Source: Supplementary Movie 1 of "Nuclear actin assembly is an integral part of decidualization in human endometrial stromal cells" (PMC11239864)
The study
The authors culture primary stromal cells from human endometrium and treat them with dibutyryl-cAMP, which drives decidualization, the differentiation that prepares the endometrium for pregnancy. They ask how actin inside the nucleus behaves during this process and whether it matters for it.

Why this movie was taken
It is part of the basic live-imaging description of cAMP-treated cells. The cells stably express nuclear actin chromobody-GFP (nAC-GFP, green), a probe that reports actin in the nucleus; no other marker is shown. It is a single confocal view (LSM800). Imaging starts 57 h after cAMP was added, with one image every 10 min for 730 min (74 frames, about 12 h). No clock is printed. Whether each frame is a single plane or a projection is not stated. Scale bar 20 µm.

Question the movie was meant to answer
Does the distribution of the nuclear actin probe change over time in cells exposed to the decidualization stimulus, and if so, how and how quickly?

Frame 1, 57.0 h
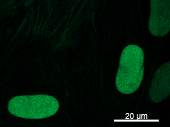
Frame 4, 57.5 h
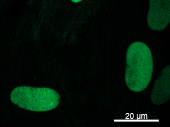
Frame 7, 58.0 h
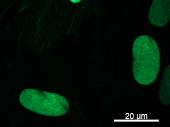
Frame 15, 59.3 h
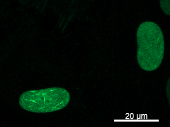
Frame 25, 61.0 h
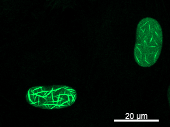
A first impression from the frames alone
Diffuse nuclear actin probe converts into a micrometre-scale bundle network that lasts about 9-10 h. Frames: both nuclei are nearly even at 57.0 h, show separate short threads (lower by 59.0-59.3 h, upright by 61.0 h), then long connected bundles that remain at 69.2 h. Known: serum- and calcium-induced nuclear filaments in fibroblasts last only one to two minutes (PMC6872576). A network kept for hours in nuclei that show no division therefore looks like a stable differentiated-state structure rather than a signalling pulse. Inference: the stability probably needs bundling or crosslinking. The link to cAMP is not tested in this movie.

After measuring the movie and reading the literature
Hormone-mimic cells build hours-long actin networks inside nuclei
In two of two fully followed nuclei of uterine lining cells given a pregnancy-preparing signal, an even glow of a nuclear actin probe turned within about 1-1.5 hours into a network of bundles that was still there when filming stopped 8-10 hours later, which is the main result the authors already report.

When endometrial stromal cells receive a decidualizing signal, actin inside some nuclei changes from an even pool to a network. The first reader saw this in two nuclei, and the pixels agree in 2 of 2. Thread-like signal is near zero at first, rises from 59.2 h in the lower nucleus and 61.0 h in the upright one, and reaches 90% of plateau about 1.5 h and 0.7 h later. It never collapses. The network lasts at least 10.0 h and 8.2 h, its end unseen. Mean probe signal barely moves while the even haze falls, which fits redistribution. Clipping is heavy in the lower nucleus but slight in the upright one, so it does not create the result.

Movie 2 repeats this only in part. One nucleus already holds thin filaments and thickens, one goes from even to short filaments, one keeps mainly short filaments, and the two dim nuclei measured stay even. Movie 3 shows one nucleus losing its bundles after cAMP withdrawal, beside another that keeps them.

The interpretation needs trimming. A sustained state rather than a minute-long pulse is well supported: calcium-induced filaments seen with a similar probe last 60-120 s. A need for crosslinking is untested. The network persists but its layout does not: pattern correlation falls from about 0.86 at 10 min to 0.45 at 4 h, and by 6 h (one pair per nucleus) it is at the scrambled null in the lower nucleus. Rolling of the nucleus may explain part of this. A nuclear actin pool raised about twofold, with less exporter, could sustain filaments without a crosslinker.

The main doubt is the probe. Probe-free treated nuclei show more phalloidin signal than untreated ones, but not the network, so the reader's refuting condition is partly approached. The chromobody may thicken or prolong filaments. It is not sufficient alone: untreated probe-positive nuclei form no bundles over 300 min under the same settings, and counts rise with cAMP. R62D actin and XPO6 reduce assembly, though only partly, and roughly 5-10% of untreated cells are positive.

None of this is new. Figure 1d is this movie; Supplementary Fig. 2 counts the network; the Discussion states that the assembly is stable for days and unlike transient early-G1 actin. The reader's proposed untreated, phalloidin and R62D checks are already in the paper. What I did not find there is how fast bundles turn over within the lasting network; photobleaching recovery with three-dimensional imaging could settle it.

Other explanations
1) The chromobody stabilises or coarsens filaments that are finer without it. For: probe-free cAMP cells show mainly phalloidin-positive nuclear puncta and the authors state the network was not seen with phalloidin; in Movie 2 the 2 dim nuclei measured stayed even while brighter ones had filaments, too few to test dose dependence; a different probe, Lifeact-EN, has concentration-dependent stabilising effects. Against: untreated probe-positive nuclei lack bundles; a bright lower-left Movie 2 nucleus (mean about 140-190) did not progress to a full network; probe did not change nuclear actin amount. Sole cause 0.1; contributor to thickness and lifetime about 0.4.
2) Light-induced stress. Against: Fig. 1e, imaged even nuclei in Movie 3, fixed-time counts. 0.02.
3) Post-mitotic early G1 filaments. Against: no division and near-constant area from 57 h. A division before 57 h is unseen. 0.02.
4) Focus change or overlying cytoplasmic fibres. For: cytoplasmic fibres fade. Against: bundles stay inside the nucleus and move with it, onsets staggered. 0.01.

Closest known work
Nearest: PMC11239864 (opened, source): same cells, same movie, same conclusion including stability over days and contrast with transient filaments. Left over: only single-nucleus timing and the changing layout.
PMC6872576 (opened): same kind of probe in NIH3T3; calcium-triggered filaments last 60-120 s. It also notes longer-lasting filaments at mitotic exit, so minutes is not the general rule.
PMC12727941 (opened): nuclear chromobody bundles in ferroptotic HT-1080 cells appear at about 90 min, last about 90 min, phalloidin-positive; shorter-lived, ends in death.
PMC4577826 (opened): DNA damage gives long phalloidin-positive nuclear filaments and documents probe effects; different trigger.
PMC4110419 (opened): overexpressed nuclear-targeted actin forms bundles in cells that do not proceed through mitosis; forced actin.
PMC8479699 (abstract only): filaments in differentiating T helper nuclei. PMC8977058 (abstract only): nuclear F-actin in oocytes.

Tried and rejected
Repeated or spliced frames: none in Movies 1 and 2; Movie 3 frames 1 and 4 are pixel-identical, which does not affect Movie 1. Clipping as cause of apparent bundles: rejected, upright nucleus hardly clips. New import or expression of probe: not needed, mean nearly constant. Stability of individual bundles over 9-10 h: not supported. 'Movie 2 repeats the full conversion': dropped after viewing at low gain; no nucleus there goes from even to network. Automatic per-nucleus series in Movie 2 was patchy, so hand-placed regions were used; the central-nucleus frame-26 value (CV 0.54) is probably misplaced and ignored. Probe-level dependence: too few nuclei.

